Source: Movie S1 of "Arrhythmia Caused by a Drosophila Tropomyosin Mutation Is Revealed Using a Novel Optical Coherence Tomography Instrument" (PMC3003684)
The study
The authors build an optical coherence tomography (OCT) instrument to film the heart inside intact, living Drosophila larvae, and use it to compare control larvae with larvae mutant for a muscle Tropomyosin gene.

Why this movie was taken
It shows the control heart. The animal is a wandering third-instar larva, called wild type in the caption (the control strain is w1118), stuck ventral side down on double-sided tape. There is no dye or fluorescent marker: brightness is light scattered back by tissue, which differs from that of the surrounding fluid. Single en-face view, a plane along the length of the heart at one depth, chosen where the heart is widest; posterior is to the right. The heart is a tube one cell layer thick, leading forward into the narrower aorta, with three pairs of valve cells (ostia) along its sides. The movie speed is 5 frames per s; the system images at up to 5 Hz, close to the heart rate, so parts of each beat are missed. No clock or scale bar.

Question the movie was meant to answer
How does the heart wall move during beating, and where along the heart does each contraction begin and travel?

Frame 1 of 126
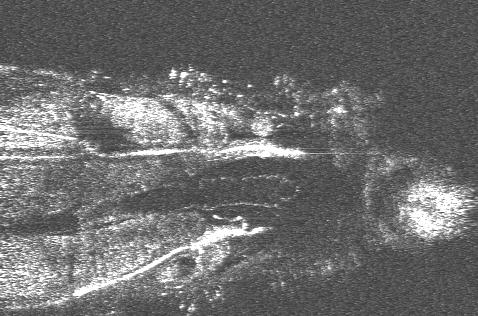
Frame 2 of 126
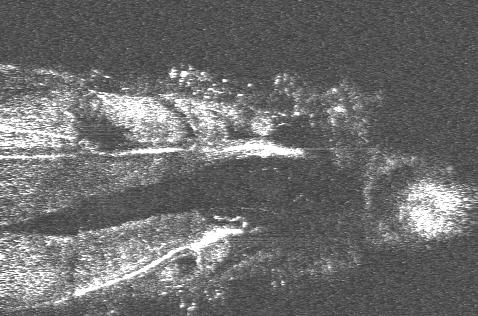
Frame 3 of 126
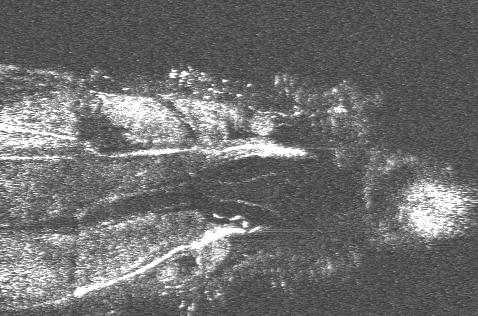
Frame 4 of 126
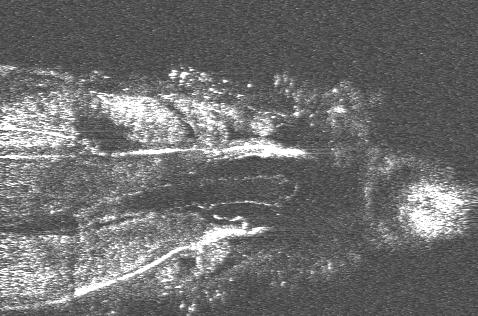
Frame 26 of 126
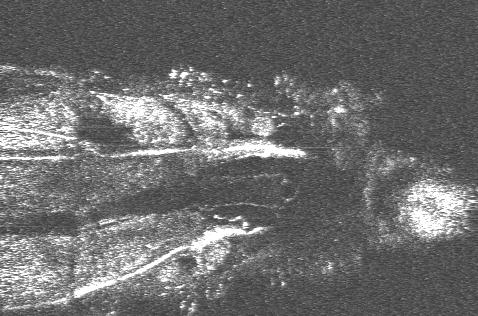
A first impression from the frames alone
Slow phase drift replays the beat in a fixed order; that order gives forward-travelling contraction if the true rate is near 3.4 Hz. Seen: every third frame lands almost at the same beat phase and drifts slowly, so each stride-of-three series replays a beat in slow motion. All three series pass through the same order. Passage closed with aorta broad is followed by closed/thin, open/thin, open/broad and closing/broad (1, 4, 22, 43, 46, 76, 79, 97, 115; 8, 11, 26, 29, 47, 68, 83, 86, 122; 3, 15, 18, 36, 51, 66, 87, 108, 126). A synchronous tube would retrace a single line; this one traces a loop. Inference: if the true rate is just above two beats per three frames (about 3.4 Hz), this replay runs forward in time. The passage then closes before the aorta thins and reopens before it refills, and the diverging hind walls of 3 and 108 show the hind end relaxing before mid-chamber. If the rate is 1.6 Hz, or 6.6 Hz, which the notes did not list, the replay runs backward and the same frames show head-to-tail travel. Established knowledge: larval hearts are reported to beat at several Hz and normally pump forward. Both point to the 3.4 Hz reading, so rate and direction, which the notes left as two open points, are one coupled choice.

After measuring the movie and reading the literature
Undersampled fly heartbeat replays a tail-to-head wave
In this one larva the heart beat about twice in every three pictures, so the movie replays one beat in slow motion; timing clues inside each picture favour about 3.4 beats per second, at which the beat travels from tail to head, as the authors already say.

A larval fly heart is a tube that normally squeezes blood forward. This movie films one larva at about five frames per second, too slowly to follow each beat. The first reader noticed that every third frame catches nearly the same moment of the beat.

That is correct. The heart has one sharp frequency, 0.324 cycles per frame, with aliased harmonics where they should be, and a steady rhythm. Sorting all 126 frames by phase gives one clean beat. In replay order the rear tip moves first, the rest of the hind chamber follows within 0.06 cycle, the passage is nearly in step, and the probable aorta lags by 0.18 cycle, or 0.24 after row correction. All 3 interleaved series and both halves agree. The lag is real, but it is a plateau, slightly non-monotonic, followed by a step. A single brightness measure across passage and aorta shows the same step.

Whether replay order is true order depends on the unseen rate. Proof would need a fast line scan of this larva or the scan direction, and neither is available; attempts to read scan direction from the two mutant movies failed. The pixels do give a partial clock. Rows are recorded 0.5 ms apart, and the two sides of the heart should move together, so their apparent timing difference shows how much of a beat passes per row. Heart walls give 0.00186 cycle per row (95% 0.00145-0.00226, 7 of 7 columns); flanking tissue gives a lower 0.00134 (0.0011-0.0016, 18 blocks). Predictions are 0.0008 for 1.6 Hz, 0.0017 for 3.4 Hz and 0.0033 for 6.6 Hz, and a synthetic control recovered each. Tissue falls just short of 3.4 Hz, but both measures exclude the slow and fast rates if the two sides are synchronous. The closed phase, 115 ms at 3.4 Hz, resembles the spacing of Doppler bursts in another control, and 203 beats/min is mid-range for controls. I put 3.4 Hz, and so tail-to-head travel, at about 90%, as inference.

The source paper already cites this movie for a peristaltic wave of caudal origin in all 60 controls and admits that 5 Hz misses parts of the beat. Its five figures and table show no lag, aliasing or dependence of direction on rate. The biology is therefore not new. What is added is a way to recover the order from undersampled frames, and, in one animal, a possible delay at the aorta whose cause is untested.

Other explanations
(a) 1.62 Hz, not aliased, head to tail: about 8%. FOR: scan direction unproved; would make contraction the fast phase; rate lies at the edge of control range. AGAINST: predicted skew 0.00081 is below both measured intervals; 240 ms closed phase; authors report caudal origin in 60 of 60 controls. (b) 6.62 Hz (head to tail) or 8.38 Hz (tail to head): under 1%. AGAINST: skew 2-3 times too large; above all control rates. (c) Order made only by row timing: rejected; correction raises the aorta lag and the hind-chamber stations share the same rows. (d) Acquired at 2 Hz, shown at 5: about 2%. FOR: paper pooled 2 and 5 Hz data for shortening fraction. AGAINST: caption states 5 frames/s. (e) Duplicate or spliced frames: none seen; frame differences 19.3-22.5.

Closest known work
Nearest opened: PMC3003684 (the source): same movie and same conclusion of caudal-origin peristalsis; left as new are only the alias analysis, the row-timing check of rate, and the lag profile in one larva. PMC11925464 (opened in passages): larval hemolymph is pumped forward and a valve separates heart and aorta; no wave-lag measurement in the passages read. Not opened, seen only as search entries: PMC7720908, temporal aliasing in microscopy treated by coloured illumination; PMC7403774, 4D OCT of pumping in embryonic mouse heart. Slama and Farkas, and Rizki, are known to me only as cited by the source. Searches found no lag map of this kind in larval fly heart; that is a limited search.

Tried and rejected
Scan direction from the large jumps in S2 (58-59) and S3 (26-27): whole frame changes at once, no tear. From isolated beats in S3: frame 131 suits top-down, frame 126 does the opposite in the brightness measure: 1 for, 1 against, inconclusive. From S2 crawling: deformation uneven. First wall tracker lost a wall at x=216, 222, 234, 240 and 282 and those columns were dropped. Fast opening/slow closing as an arrow of time: no reference found. Loop-area permutation: weak.

